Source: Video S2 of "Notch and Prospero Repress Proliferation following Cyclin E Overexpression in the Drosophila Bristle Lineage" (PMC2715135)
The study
The authors overexpress the G1 cyclin Cyclin E (CycE) in the cells that form the small mechanosensory bristles of the fly, and test how these cells respond and what keeps them arrested. Normally each bristle organ comes from one precursor cell through a short, fixed series of asymmetric divisions.

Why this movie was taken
It follows the lineage live in a pupa overexpressing CycE; Video S1 is the control without CycE. Genotype: neur>CycE, H2B::YFP, PON::GFP; the neur-GAL4 driver expresses all three in the bristle lineage. Green: Histone2B::YFP, marking DNA (nuclei and chromosomes). Red: PON::GFP (Partner of Numb), shown in false colour, whose unequal inheritance at division helps identify daughter cells. Single panel with several cell clusters of the dorsal thorax; dorsal view, anterior up. Arrows were added by the authors. Confocal imaging at 25 °C; Methods give one image every 3 min, but whether every image is in the movie is not stated. No clock is visible in the two frames checked, and no scale is given.

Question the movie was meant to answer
How do the cells of the bristle lineage divide when CycE is overexpressed, and which cells divide?

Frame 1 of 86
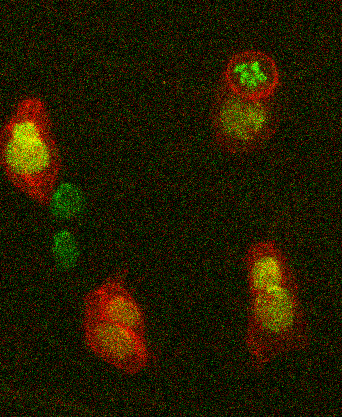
Each cluster is a developing mechanosensory bristle in the pupal notum. Normally a precursor, pI, divides along the body axis into an anterior pIIb, which inherits Numb and its partner PON, and a posterior pIIa, in which Notch is active. In control lineages pIIb divides first, roughly perpendicular to the epithelium, giving a small glial cell and pIIIb. pIIa then makes the shaft and socket cells, and pIIIb the neuron and sheath cell; these stop cycling and differentiate. Cyclin E with Cdk2 drives entry into S phase, so forcing its expression tests whether extra G1/S drive can add divisions, and in which cells.

Four clusters each show two nuclei stacked front to back, the anterior one smaller in at least two of them, consistent with pIIb/pIIa pairs. A single plane could hide a basal cell, so this staging is provisional. In one cluster the anterior cell, probably pIIb, has rounded up with condensed H2B-marked chromosomes, as in prometaphase, while its posterior partner stays in interphase. PON rings its cortex without an obvious crescent; a basal crescent could be hidden in this view. The other pairs are in interphase. Two weaker H2B-positive nuclei beside one cluster lack detectable PON, so their lineage is uncertain. One mitosis alone cannot yet be attributed to CycE.

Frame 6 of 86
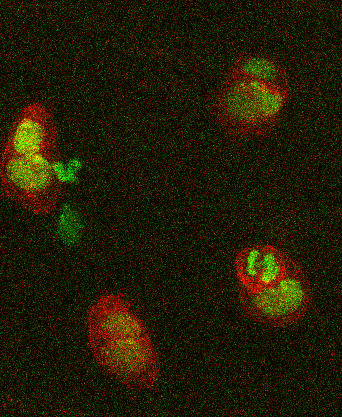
The pIIb cells are dividing while their posterior pIIa partners stay in interphase, so the normal order of the lineage still holds under CycE. The cell that was in prometaphase has separated its chromosomes into two compact masses, one anterior and one overlapping pIIa, whose nuclei have since decondensed. PON concentrated around the posterior mass, so this division was unequal. In control pIIb divisions the Numb/PON-rich daughter is the basal glial cell, so that is probably its identity, with the anterior cell as pIIIb, though depth is not resolved here.

In a second cluster the anterior cell condensed its chromatin, then rounded up. Its chromosomes form two parallel bars inside one still-round cell with PON all around the cortex, which is probably a prometaphase ring seen edge-on rather than anaphase. The other two pairs remain in interphase.

One of the PON-negative neighbours has also condensed its chromosomes. It is therefore a cycling cell, perhaps epidermal, and should not be counted as a CycE-induced division. No clearly extra division has appeared yet.

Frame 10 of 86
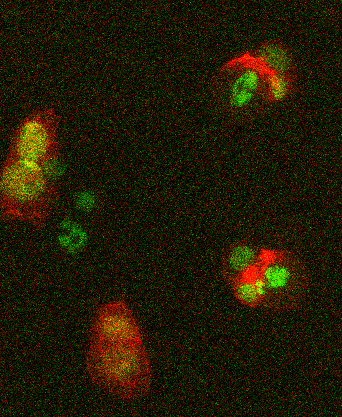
The two leading lineages have now reached pIIa division, the next step of the normal programme, so CycE has not yet added a visible extra division. In the cluster where pIIb had already divided, pIIa condensed its chromatin and entered prometaphase or metaphase. PON gathered into a strong anterior cortical crescent facing the pIIb daughters, whose nuclei remain decondensed. In control lineages this crescent directs Numb to the future shaft cell, where it blocks Notch; polarity is thus intact under CycE.

In the second cluster, pIIb formed a compact metaphase plate, then divided into a PON-poor anterior daughter and a PON-rich posterior one, probably glial. The neighbouring pIIa began condensing before that division finished and is now mitotic. The same overlap occurs in the control movie, where pIIa condenses as pIIb reaches anaphase, so it is not a sign of CycE.

The other two pairs stay in interphase. The dividing neighbour, probably epidermal, produced two daughters without detectable PON, and the adjacent PON-negative nucleus is condensing into a ring.

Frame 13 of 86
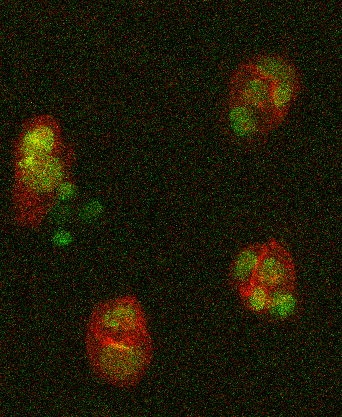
Both leading lineages have completed pIIa division and returned to interphase, each now showing four nuclei: the two pIIb daughters plus two new pIIa daughters. In each, pIIa separated its chromosomes along the front-back axis, and the anterior daughter kept a strong PON cortex while the posterior one received little. By the control lineage, these are the prospective shaft and socket cells, with Numb probably limiting Notch in the anterior one. CycE has therefore not prevented unequal inheritance. The daughter nuclei then decondensed and enlarged, and PON lost its sharp crescent, as expected on mitotic exit.

These four-cell clusters still fit the normal programme: pIIIb owes one more division, so only mitoses beyond it would be extra. The other two pairs lag; in one, the pIIb chromatin has become patchy, perhaps early prophase.

The second PON-negative neighbour also divided, leaving two pairs of such nuclei, again probably epidermal proliferation outside the lineage.

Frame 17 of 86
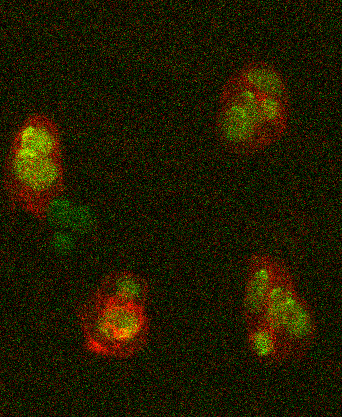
The third lineage has now made its pIIb division, again before pIIa, so the normal order still holds under CycE. Its patchy pIIb chromatin was indeed prophase: the cell rounded up and its condensed chromosomes formed a prometaphase ring, while PON became strongest on the cortex facing pIIa. The chromosomes then separated into a small PON-poor anterior daughter and a PON-rich posterior one overlapping pIIa, matching the two earlier pIIb divisions (probably pIIIb and glial cell). The anterior nucleus is already decondensing. A PON patch has also appeared at the posterior edge of this cluster; it could be part of the PON-rich daughter or pIIa cortex, and the overlap prevents a choice.

Both four-cell lineages stay in interphase as their nuclei shift and partly overlap; the pIIIb division is not yet visible. The fourth pair also remains in interphase, its bright H2B spots probably being heterochromatin. The neighbouring PON-negative nuclei have decondensed after mitosis. No extra division is evident.

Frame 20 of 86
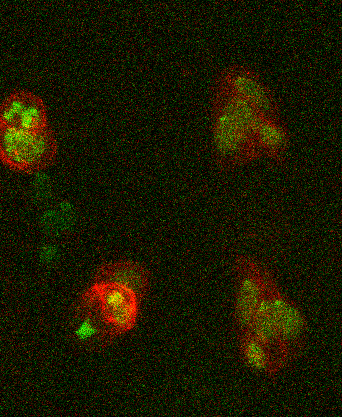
The third lineage has now made its pIIa division, so three clusters have followed the normal pIIb-then-pIIa order under CycE. pIIa condensed its chromatin soon after pIIb divided, formed clumped prometaphase chromosomes, and gathered PON into a strong crescent on its anterior cortex, facing the pIIb daughters. Its chromosomes then separated. One compact mass lies in the PON-poor posterior cell; the other is probably the bright mass within the PON-rich anterior region, where it overlaps a decondensed nucleus, likely the glial cell's. By the control lineage, these are the prospective socket and shaft cells. The posterior PON patch noted earlier vanished before this crescent formed, so it did not mark the inherited domain.

In the last pair, pIIb is now in prophase or prometaphase, its chromatin broken into bright clumps while pIIa stays in interphase. The two four-cell lineages remain in interphase, with pIIIb yet to divide, so no mitosis is extra so far.

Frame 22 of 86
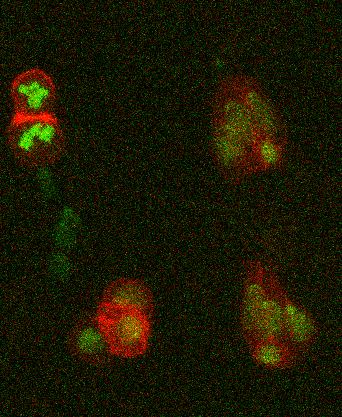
In the last two-cell lineage, pIIb and pIIa are now in mitosis together. pIIb's chromatin, already clumped, became distinct condensed chromosomes, and pIIa went from patchy chromatin to thick chromosome arms before pIIb reached anaphase. pIIb still entered first, so the order holds, but the gap has shrunk. Some overlap is normal: in the control movie pIIa condenses as pIIb reaches anaphase, as it did in the second lineage here. This lineage goes a little further, because pIIa is already in prometaphase while pIIb has not yet divided. CycE may be bringing pIIa's entry forward, but a prolonged pIIb mitosis or ordinary variation would look the same. PON now forms a strong band where the two cells meet. By comparison with the other lineages this is probably mainly pIIa's anterior crescent, with some contribution possible from pIIb's facing cortex.

The third lineage has left mitosis: the PON-poor posterior daughter's chromatin expanded into a round interphase nucleus, and the bright mass in the PON-rich region dispersed, supporting completed pIIa division. PON there became less sharply confined.

The two four-cell lineages stay in interphase, with no extra mitosis so far.

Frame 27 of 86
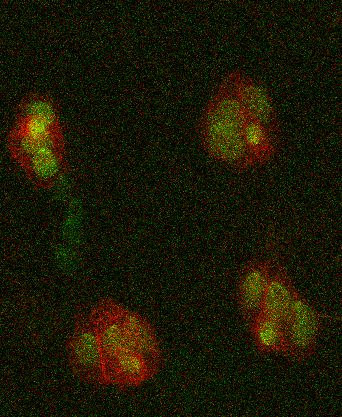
The last two-cell lineage has become a four-cell cluster: pIIb and pIIa passed through anaphase within the same interval between images. pIIb had compacted its chromosomes while pIIa's were still a broader clump, so pIIb was probably slightly ahead. In the other three lineages pIIa separated its chromosomes about nine, two and four images after pIIb, and in the one control lineage three to four images after, so this delay is variable and CycE does not shorten it uniformly. No extra division has been added.

Unequal inheritance survived this near-synchrony. pIIa's anterior daughter, probably the prospective shaft cell, carries PON around its cortex, while the posterior, prospective socket cell has little. This supports the earlier reading that the PON band was mainly pIIa's crescent. Of the two anterior pIIb daughters, one overlaps strong PON and is probably glial. All four nuclei then decondensed, consistent with Cdk1 inactivation, and drew closer together.

The third lineage now resolves four interphase nuclei as its PON becomes weaker and more diffuse. The two older lineages remain in interphase, with no pIIIb mitosis visible. All four clusters have therefore reached the expected four-cell stage.

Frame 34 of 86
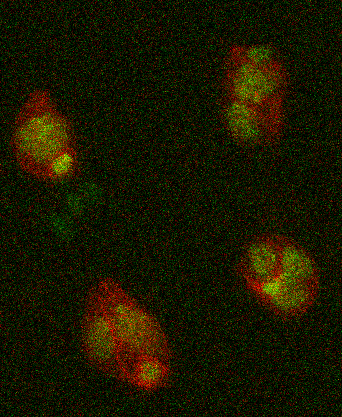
One lineage has probably taken the last normal step, pIIIb division, so CycE still has not produced a clearly extra mitosis. In one of the four-cell clusters, the anterior-most cell condensed its chromatin into a ring-like group, with PON strongest on its posterior side. A small, compact, PON-poor chromosome mass then appeared at the anterior tip and re-expanded into a nucleus, as expected after anaphase and mitotic exit rather than in a dying, pyknotic cell. A second small, faint nucleus appeared at the same time just behind it, bordered by the PON-rich cortex, and is probably its sister. In controls, pIIIb's Numb-rich daughter becomes the neuron, so the anterior cell is probably the prospective sheath cell and the other the prospective neuron. The control pIIIb divides with the same geometry.

In the cluster behind it, the anterior-most cell has rounded up with patchy chromatin and PON gathering on its posterior side, probably pIIIb entering prophase. The other two lineages show no mitosis; in both, the small, bright nucleus, probably glial, moved to the posterior edge within PON-rich cytoplasm. Control microchaete glia leave their cluster and die by apoptosis; this could be the start of that departure, but no fragmentation is visible.

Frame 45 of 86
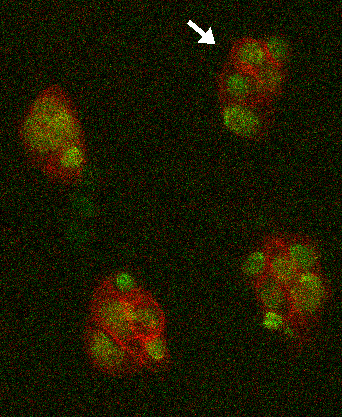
CycE has now driven extra divisions in two lineages, each time in the larger anterior pIIa daughter, the prospective shaft cell. In the arrowed lineage, where pIIIb had already divided, this cell condensed its chromatin, formed a PON crescent facing the pIIIb daughters and separated its chromosomes; the anterior daughter keeps the stronger PON rim. The probable sheath cell and neuron stayed visible beside it as faint interphase nuclei, so neither was the cell dividing, and the probable socket nucleus at the posterior also stayed in interphase.

A second lineage made two divisions in quick succession. First pIIIb, the anterior-most cell, left a small PON-poor daughter at the cluster edge, probably the sheath cell. Then the large cell beside it gathered PON toward the pIIIb daughters and split into a PON-rich and a PON-poor daughter; this is the extra division, and six nuclei now resolve. A third lineage made its pIIIb division, and the fourth shows no mitosis. Selective re-entry suggests that CycE is sufficient only in some cells, perhaps those with low Notch activity.

Just before its shaft cell divided, the arrowed lineage's probable glial nucleus collapsed into a compact body, left the cluster and faded, consistent with the normal glial apoptosis.

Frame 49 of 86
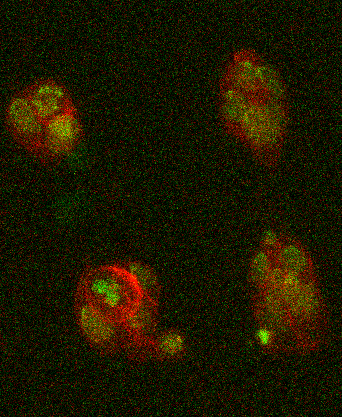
CycE is now pushing a third lineage past its normal endpoint. In the cluster whose pIIIb-like division left a PON-poor nucleus at its anterior tip, that nucleus has re-expanded, as expected after mitotic exit. A large neighbouring cell has meanwhile rounded up, and PON spread along its cortex, then sharpened into a crescent facing the re-expanded nucleus as the chromosomes condensed. The cell is in prometaphase or metaphase and is probably the prospective shaft cell, as in the two lineages before it, while the posterior nucleus, probably the socket cell's, stays in interphase.

This cluster's small, probably glial cell is moving away, still joined to it by PON-labelled cytoplasm. In the six-nucleus lineage, the corresponding nucleus formed a bright rim, then collapsed into a compact mass without separating. This suggests apoptotic chromatin condensation, as in control glia, although an arrested mitosis is possible. Its other five nuclei stay in interphase.

The arrowed lineage remains in interphase. In the last lineage, an anterior nucleus has coarser chromatin, perhaps early prophase.

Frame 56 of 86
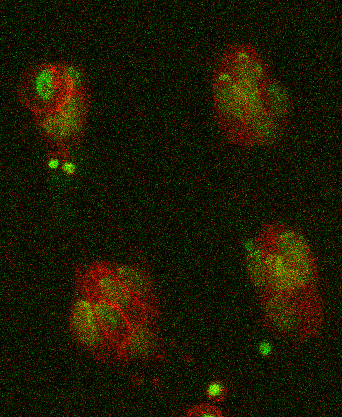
CycE has now pushed the last lineage past its endpoint too, so all four lineages have entered at least one extra mitosis. In that lineage the coarser anterior chromatin was prophase: the chromosomes condensed with PON on the posterior side, and a compact PON-poor nucleus was left at the anterior tip, matching the earlier pIIIb divisions. Soon afterward a second, larger cell rounded up with compact chromosomes and a PON crescent facing its sister cells. It is probably the prospective shaft cell, repeating the order seen in the neighbouring cluster, where the extra division has finished: the chromosomes separated, one daughter kept the stronger PON rim, and both are back in interphase.

CycE does not spare the probable glia. One nucleus brightened, then broke into two compact bodies outside its cluster. Another shrank and detached, leaving PON-labelled remnants behind. The previously collapsed nucleus drifted away as a single fading ball, favouring apoptosis over arrested mitosis.

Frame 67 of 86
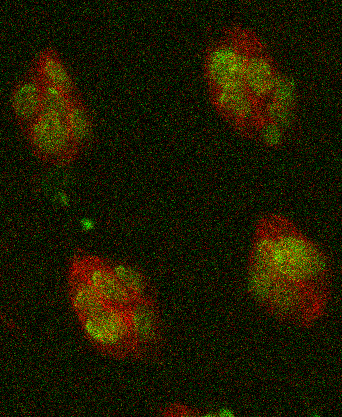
CycE's extra proliferation is continuing and has reached a second cell type. The last lineage has completed its extra division: the metaphase cell, probably the prospective shaft cell, separated its chromosomes quickly into a PON-rimmed daughter and a PON-poor one, and both returned to interphase while PON became diffuse.

The lineage arrowed earlier has now made another extra mitosis. Its marked posterior-lateral nucleus became smaller and denser and formed a compact chromosome bar while the cell rounded up with PON along its border. Two small nuclei then appeared, one at the posterior edge outlined by PON and the other deeper in the cluster beside the probable sheath nucleus. The dividing cell had been a faint nucleus just behind the sheath cell since the pIIIb division, so it is probably the neuron; the two shaft-cell daughters and the larger, brighter probable socket nucleus stayed on the opposite side in interphase. It does not therefore contradict the idea that high Notch prevents re-entry.

The other two lineages show no clear mitosis. The two compact bodies from the probable glial cell moved away and one faded without re-expanding into a nucleus, supporting apoptotic fragmentation rather than division.

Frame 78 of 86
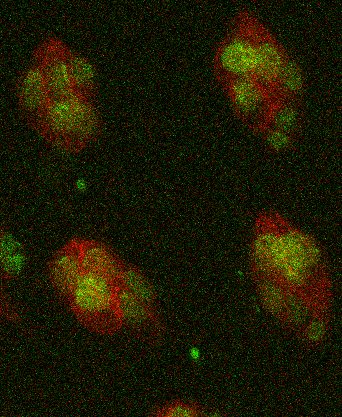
CycE has driven another late mitosis, now in the lineage directly posterior to the one that divided last. A posterior cell rounded up with condensed chromosomes and PON concentrated on its outer, posterior cortex. It formed a metaphase plate across the body axis, then quickly separated its chromosomes. The posterior daughter started compact with a PON rim, while the anterior one had no clear rim; both are now small interphase nuclei. The dividing nucleus can be followed back as a faint nucleus beside the PON-poor pIIIb daughter, so it is probably the neuron, pIIIb's Numb-inheriting daughter. The posterior PON bias, opposite to pIIa's and like pIIIb's, fits this. The largest nuclei stayed in interphase, which fits the socket cell remaining arrested.

In the lineage that divided last, the two small daughters have stayed as decondensed nuclei at the posterior-lateral side, which confirms a completed division. The other two lineages show no mitosis, although their nuclei shift. One apoptotic fragment faded; another persists, compact and mobile, without rebuilding a nucleus.

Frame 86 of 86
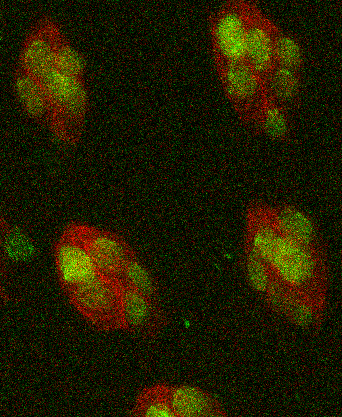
CycE-expressing cells added no visible mitosis in this last interval. Their chromatin stays decondensed and PON is spread through the cytoplasm and cell borders without a new crescent. This could mean a permanent exit or only a long interphase, and the movie ends too soon to tell. Cells can divide again under CycE, but they do so rarely and at different times, so G1/S drive is probably not the only limit.

The nuclei rearranged within the clusters, making five or six resolvable in most. The anterior right lineage now spreads out six, matching one socket cell, one sheath cell and the paired daughters of the shaft cell and probable neuron. That exceeds the four cells expected in a control organ after glial loss.

In the posterior left lineage, one large, strongly H2B-labelled nucleus moved to the cluster edge without condensing. It is probably the posterior pIIa daughter, the socket cell, which has not divided since its birth. Microchaete shaft and socket cells normally endoreplicate at about this stage [PMC3368872], so extra DNA here need not be due to CycE, and focal depth or driver strength could also explain the brightness. The remaining fragments shrank and were largely gone, consistent with clearance of apoptotic debris.

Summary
Each bristle lineage pairs a fixed series of asymmetric divisions with a stop, and CycE weakened the stop more than the series. The file holds 83 distinct images (frames 38, 71 and 72 repeat the one before), so at 3 min each it covers about 4.1 h; times below leave out the repeats. Between frames 1 and 27 (0–78 min), all four pIIb cells entered mitosis before their pIIa sisters, and pIIa's anterior daughter inherited most PON. pIIIb-like divisions followed between frames 31 and 52 (about 90–150 min), leaving PON-poor cells that are probably sheath cells.

Extra mitoses began at about frames 40–43 (114–123 min), and all four lineages had entered one by frame 56 (162 min). In each, the first extra division was in the large, anterior pIIa daughter, probably the prospective shaft cell. Two later, posterior divisions (frames 62–64 and 70–74, about 180–210 min) were probably neurons. All four probable glia still condensed and left or fragmented, consistent with apoptosis. By frame 86 (246 min), clusters showed about five or six interphase nuclei, instead of the four expected after glial loss.

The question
The movie answers much of it. The normal sequence is kept, and mitoses are then added (frames 40–74). Extra divisions are few, staggered and selective: the probable shaft cell divided in all four lineages, the probable neuron in two, and the probable socket and sheath cells showed no identifiable mitosis. This suggests that Numb-inheriting cells respond to CycE while high Notch activity opposes it, but the sheath cell may have its own brake. In Video S1, one control lineage shows no further mitosis for 21 images after pIIIb divides, whereas the probable shaft cell divides within about 12 images of that point under CycE. The control ends too early to cover the later neuron-like divisions. Identities rest on position, PON and tracking through overlaps; Su(H), Elav and Prospero staining would settle them.

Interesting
1. Extra divisions can remain polarized: PON formed crescents in all four probable shaft cells (frames 40–57), with unequal inheritance, and a posterior bias in one neuron-like division (frames 70–74). Polarity machinery may outlast the normal last mitosis. I am fairly confident of the crescents, less of their consequence. Imaging aPKC and a Notch reporter would show whether daughters differ in fate.

2. One lineage divided pIIb and pIIa almost together (frames 22–24), but the separation was about nine, two and four images in the other three, and three to four in the single control lineage, where the two mitoses also overlap. This looks more like variation than a uniform advance by CycE. Measuring intervals in many control and CycE lineages, with an S-phase marker, would test it.

3. At least two lineages end with a large, strongly H2B-labelled nucleus (frame 86), in both probably the undivided socket cell. Its H2B signal per area roughly doubled from frame 45, more than in the small inner nuclei. Socket and shaft cells of microchaetes normally endoreplicate [PMC3368872], so this may be the normal endocycle, and CycE could have made it faster or done nothing. Driver strength and focal depth remain possible. EdU and DAPI quantification with Su(H) staining, against controls, would test it.

